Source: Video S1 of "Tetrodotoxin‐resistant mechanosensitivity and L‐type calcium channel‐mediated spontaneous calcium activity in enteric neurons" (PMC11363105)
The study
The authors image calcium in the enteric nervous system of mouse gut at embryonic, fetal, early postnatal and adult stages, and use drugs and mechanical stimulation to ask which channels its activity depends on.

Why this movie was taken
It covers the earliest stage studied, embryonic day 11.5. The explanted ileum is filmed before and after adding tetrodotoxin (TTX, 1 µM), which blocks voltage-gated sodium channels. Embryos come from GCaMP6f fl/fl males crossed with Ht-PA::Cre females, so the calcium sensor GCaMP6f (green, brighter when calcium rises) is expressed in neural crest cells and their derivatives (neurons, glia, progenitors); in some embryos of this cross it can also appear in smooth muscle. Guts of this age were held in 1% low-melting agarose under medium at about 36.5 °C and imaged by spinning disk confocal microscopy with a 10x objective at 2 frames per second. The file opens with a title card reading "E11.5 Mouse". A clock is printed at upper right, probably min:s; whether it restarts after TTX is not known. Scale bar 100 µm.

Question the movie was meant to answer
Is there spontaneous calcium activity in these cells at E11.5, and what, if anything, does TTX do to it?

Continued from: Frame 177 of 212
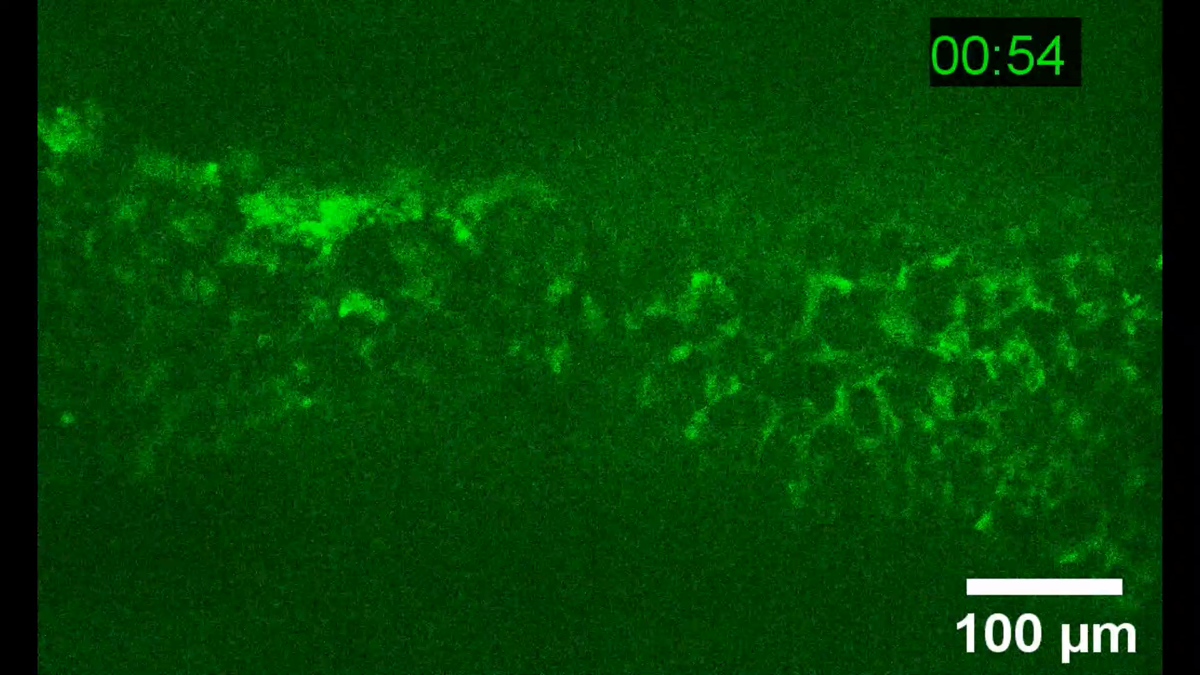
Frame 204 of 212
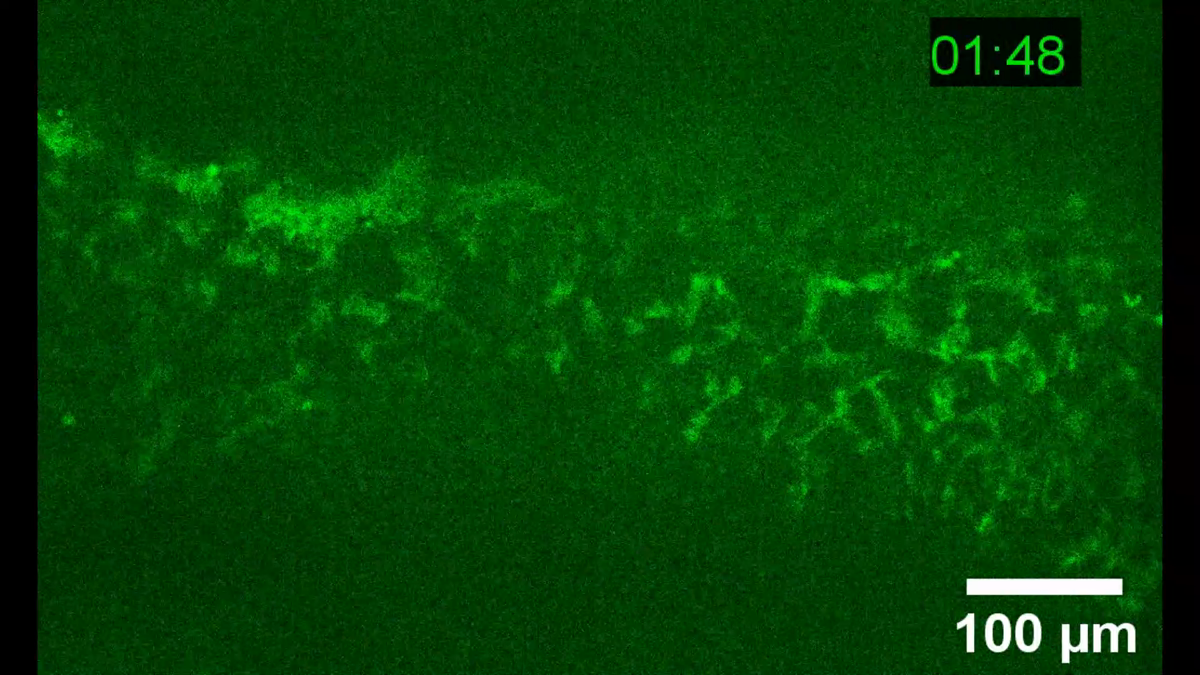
Crest-derived cells in TTX produce the largest local calcium wave so far, so neither strong calcium rises nor their passage between cells requires TTX-sensitive sodium spikes. It begins in the lower-margin cluster that had fired at baseline and at 00:30: a first trace shows at 01:16 and the cluster is near its peak by 01:18. A bridging cell lights with it, and a second cluster about 65 µm away is at its peak by 01:20, with thin processes filling around both. That lag of about 2 s gives some tens of µm per second. Smaller cells within about 50 µm follow in turn, at about 01:24, 01:26 and 01:30, so the rise spreads outward. The connected part covers roughly 105 by 75 µm.

The clusters need 8-15 s to lose half of their rise and are back near rest by 01:36-01:42. The ordered recruitment, as in the smaller baseline wave at 01:00, suggests local signalling, perhaps released ATP or contact between cells, rather than chance. Purine-linked waves among these cells are known from other work, as rare events beside far commoner single-cell ones (PMC12876838).

Elsewhere events stay scattered: the deep cell from 00:54 fades by 01:02, and edge cells take turns. The thin processes could be early neurites or progenitor protrusions.

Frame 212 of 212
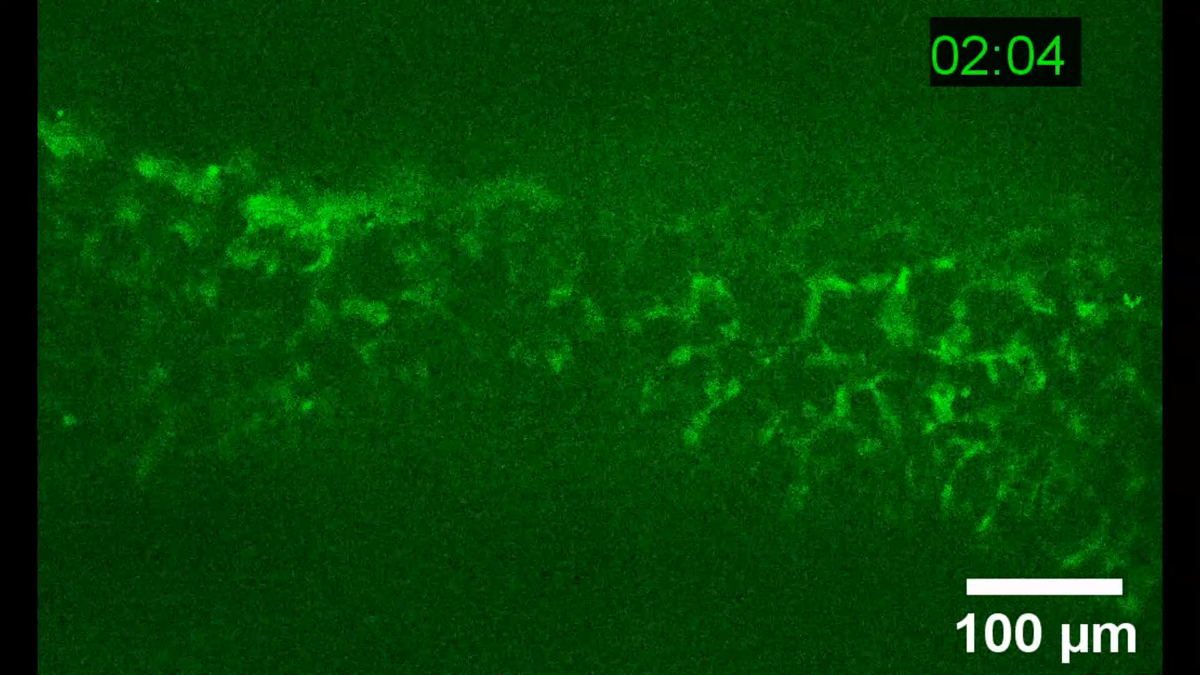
Crest-derived cells remain spontaneously active to the end of the TTX recording, still mostly at separate sites. A rounded cluster on the gut's edge brightens within about 2 s at 01:50 and dims over the next 8-12 s; a neighbour roughly 35 µm away rises at 02:02-02:04. One end of the large edge group brightens from 01:58, then a short curved strand beneath it by 02:04. Deeper in the network, the upright cell that fired at 00:36 fires again by 01:56 and is still raised at 02:04. A branching strand also lights around 01:56, at the place where the baseline wave had started. No wave crosses the network.

Across the tissue shared by both recordings, nine of eleven baseline sites checked fired again in TTX. Event counts were somewhat lower at most detection levels (for example 85 against 66, or 71 against 67), while the share of cell area active at any time was slightly higher (2.1% against 2.6%), so there is no consistent loss.

The movie therefore supports spontaneous, mostly asynchronous calcium activity at E11.5 that largely does not depend on TTX-sensitive sodium spikes, matching a later study in which 1 µM TTX left it unchanged in several guts (PMC12876838). One gut and two minutes per condition cannot exclude a modest effect or a small spiking subset.

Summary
At E11.5 the neural crest-derived cells have colonised this stretch of ileum as a loose network of short, branching strands, without compact ganglia. GCaMP6f reports their cytosolic calcium. In the pre-drug recording (clock 00:00-02:04), single cells and small clusters raised calcium at different times while most neighbours stayed steady; typical events last about 10 s at half height. One local wave broke this pattern: cells about 30 µm apart lit at 01:00 and recruited neighbours over some 60 by 80 µm by 01:08. In TTX (clock restarted, 00:00-02:04) the same gut, turned by about 22°, kept firing, largely at the same sites. A second, larger wave ran from one cluster at 01:16-01:18 to another 65 µm away by 01:20, then to smaller cells until 01:30. No wave crossed the whole network, and the tissue drifted by only a few µm. Smooth muscle fibres are absent at this age (PMC11458798), so muscle contraction is an unlikely trigger.

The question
Answered for this gut, with limits. Spontaneous activity is clear before the TTX card at frame 107 and equally clear after it (frames 150-212), so most of it does not need TTX-sensitive sodium spikes. Because the tissue is the same, sites can be matched: nine of eleven baseline sites checked fired again. In the shared area event counts were somewhat lower at most thresholds (85 against 66; 71 against 67), but the active share of cell area was slightly higher (2.1% against 2.6%), so no consistent loss appears. A later study found no TTX effect in 7-8 guts per region at E11.5 (PMC12876838). In this paper's E18.5 movie, TTX at the same dose largely silences veratridine-driven activity, which shows that it can work. Exposure time here is unknown, and one gut leaves room for a modest effect or a small spiking subset.

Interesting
1. Calcium rises fill cell bodies and thin processes, with and without TTX. I am confident of the filling, less of the cell type; in other work this activity co-localised with SOX10 and only partly with TuJ1 (PMC12876838), which favours progenitors. There, calcium also raised the cells' traction and migration. Sparse labelling with later SOX10 and TuJ1 staining would identify the cells here.

2. Local waves occur in both conditions, with ordered recruitment: a few µm per second at baseline, some tens of µm per second between the two TTX clusters. I am fairly confident of the order, not of the mechanism; ATP release or gap junctions could carry it. P2 receptor or gap-junction blockers would test it, in longer recordings because such waves are rare.

3. Events rise to half height in about 3-4 s before the peak and take 5-6 s to fall halfway, sometimes 15 s, longer than GCaMP6f's own decay. This suggests prolonged entry, store release or slow clearance; the movie cannot choose. In other E11.5 guts the activity depended on endothelin-3 signalling, external calcium, T-type and chloride channels and IP3-sensitive stores, but not on L-type channels (PMC12876838). Blocking T-type channels or the endothelin receptor in matched cells would test whether the same holds at these sites.

